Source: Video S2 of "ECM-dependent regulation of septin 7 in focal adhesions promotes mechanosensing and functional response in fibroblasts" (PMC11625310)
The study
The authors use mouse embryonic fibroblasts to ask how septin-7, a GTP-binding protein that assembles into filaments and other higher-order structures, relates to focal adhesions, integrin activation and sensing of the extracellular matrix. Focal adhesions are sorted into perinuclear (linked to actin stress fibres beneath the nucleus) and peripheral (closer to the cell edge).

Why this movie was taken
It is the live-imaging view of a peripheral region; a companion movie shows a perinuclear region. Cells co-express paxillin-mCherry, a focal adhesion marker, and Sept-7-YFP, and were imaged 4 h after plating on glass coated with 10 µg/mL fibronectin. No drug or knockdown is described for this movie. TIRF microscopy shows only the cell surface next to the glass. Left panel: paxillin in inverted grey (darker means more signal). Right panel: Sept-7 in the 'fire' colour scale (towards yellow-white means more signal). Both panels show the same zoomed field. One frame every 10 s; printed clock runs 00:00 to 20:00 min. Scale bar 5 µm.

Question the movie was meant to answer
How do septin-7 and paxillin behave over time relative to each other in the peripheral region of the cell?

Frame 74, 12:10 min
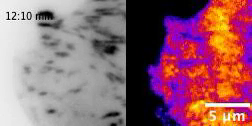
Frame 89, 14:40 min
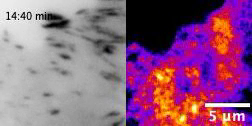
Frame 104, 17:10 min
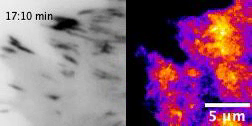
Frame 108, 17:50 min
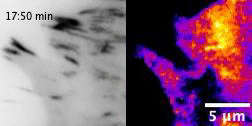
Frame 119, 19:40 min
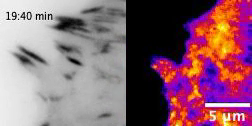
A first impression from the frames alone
A stationary Sept-7 island stays on one weak, hook-shaped paxillin cluster while the septin around it empties. Seen: a compact Sept-7-rich spot keeps the same position in the sampled frames from about 14:10 to 17:40. It overlaps a faint, curved paxillin cluster, is crescent-like at 16:30, and remains as a focus at 17:10-17:40 after septin-poor gaps open beside it. The stronger plaque about 1.5 µm farther out has no comparable focus. This qualifies my account that fine septin patches change from frame to frame and only loosely follow adhesions. Inference: septin may be stabilised at a particular kind of adhesion or actin junction (ageing, low tension, or the meeting point of a stress fibre and an arc) rather than by paxillin amount. Chance overlap or close membrane there remains possible.

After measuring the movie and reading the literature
Septin spot and faint adhesion share one place
In one cell, a bright septin-7 spot near the edge stays in one place over a faint adhesion for minutes, but it was there before that adhesion moved in, so the overlap alone cannot show whether the adhesion holds the septin.

First, what could not be tested: there is no membrane marker, flat-field image, actin label or raw data, and this is one island in one cell. One check also went against my first reading. I had thought the septin spot stood free of any adhesion before the hook arrived. In fact it lies within two pixels of faint paxillin in all 18 sampled frames.

What is seen is solid. A septin-7 island sits over the faint hook-shaped adhesion from about 14:10 to past 19:00 and hardly moves. Septin there is 1.4 to 2.5 times its surround, and none of 156 test discs in the field matches it. Much of the rise comes from the surround emptying as the lamella retracts. The stronger plaque nearby has no comparable focus. The first reader described this correctly.

The reading is less secure. The spot was already the most prominent of 189 test discs during 11:50-13:50, when paxillin beneath it was very faint. The hook then moved in, partly by shifting and partly by losing its left half. Between frames 85 and 105, septin stayed within two pixels in four of the five windows where adhesions shifted by six or more; in the fifth it went along. Across the late movie the septin pattern matches itself best unshifted while paxillin moves on, but early in the movie septin also shifted by two pixels. Over frames 95-105 hook and septin moved almost equally.

I therefore favour a place-fixed septin patch that the adhesion moved into, at about 55%, over septin held at a long-lived adhesion site, at about 30%. The cause of a fixed patch is untested. Vertical columns in the septin image would suit uneven laser excitation, but rows are coherent too, the spacing differs in the other movie, and the column at the hook is too weak to explain the spot. Close membrane is equally possible.

Adhesions do carry extra septin as a group, in 57 of 61 frames. Their septin-rich parts do not last longer across the field, although the hook itself kept its septin-rich end.

The source paper already reports that septin puncta visit peripheral adhesions transiently, without a specific link to adhesion dynamics, and its plotted lifetimes include overlaps this long. Its montage circles other adhesions. The event is ordinary in kind; what remains is a caution about reading attachment from overlap.

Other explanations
(1) Septin held at a long-lived adhesion site (about 30%). For: the island is never more than 2 px from faint paxillin in 18 of 18 sampled frames; the hook's septin-rich right end persisted while its septin-poor middle faded, in this one adhesion; islands lasting at least 10 frames are commoner on adhesions than off at all five thresholds, e.g. 15 of 335 against 3 of 166, though the mean-duration test gives p 0.066 at one threshold. Against: field-wide, septin-rich adhesion pixels persist slightly less, partial rho -0.10 to -0.20, null sd about 0.1; the spot predates the hook. The specific kinds of site proposed (ageing, low tension, stress-fibre/arc junction) are untested.
(2) Uneven excitation in the septin channel (about 20%, inside the best explanation). For: septin columns at x about 40, 68, 97-98 recur with rows 60-84 left out; column profiles agree between row bands, p 0.000-0.005, also without adhesion pixels. Against: rows are also coherent in S2 (p 0.016) and late S1 (p 0.006); the autocorrelation has no peak near 28 px, the x68 peak is weak, and S1 columns are 62-71 px apart; column gain lowers the hook ratio only from 1.65 to 1.62; paxillin background shows weaker columns at similar places in some bands.
(3) Close membrane or a substrate-fixed patch (about 35%, inside the best explanation). For: fixed position. Not testable without a membrane marker.
(4) Crosstalk from paxillin (under 3%). Against: septin contrast is flat across paxillin bins, 9.8, 10.6, 10.4, 9.0.
(5) Chain of unrelated foci (about 10%). For: median track in the field is 1 frame, and frame links allow 4 px. Against: f82-113 linked, with gaps of at most one frame; fixed-spot contrast above 1.3 in all 21 sampled bins.

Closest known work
PMC11625310 (source, opened in passages and figures): nearest. Same movie; transient Sept-7 at peripheral FAs with no specific dynamic correlation. Left as new: only the track of this one island, its existence before the hook arrives, and the mostly stationary late septin pattern. PMC11077590 (opened in passages): SEPT9 and EPLIN in human fibroblasts, septin on stress fibres and effects on adhesion size; no 10-s tracking of a septin patch against an adhesion in the passages read. PMC4210437 (Dolat 2014): could not be opened, a lead only. PMC4550233 and PMC5132149 (opened in passages): uneven TIRF fields and coherent fringes; a possible artefact, not septin.

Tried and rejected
My own earlier claim that the spot was adhesion-free before the hook: narrowed after a check. Claim that the hook slid bodily by 0.9 µm: narrowed, since part of the shift is loss of its left part. Simple stage drift: right cluster moves -6 px while others move +. Shifted-mask test: 14 of 1507 distant placements match or beat the true one for f86-107; for f92-104 it is 18 of 1640 by mean and 27 by minimum. The best are mostly on the neighbouring left patch. Septin prefers weak adhesions: not supported; object ratio rises with paxillin peak (rho 0.28), pixel bins are flat. In the hook alone, septin excess and paxillin peak are anticorrelated (rho -0.44), one object with autocorrelated frames. Septin excess with the hook present (50-59 at f93-102) exceeds f72 (32), but f120 with weak paxillin is 66. Column gain does not remove the contrast. Checks failed part-way; the failed parts were redone in checks.

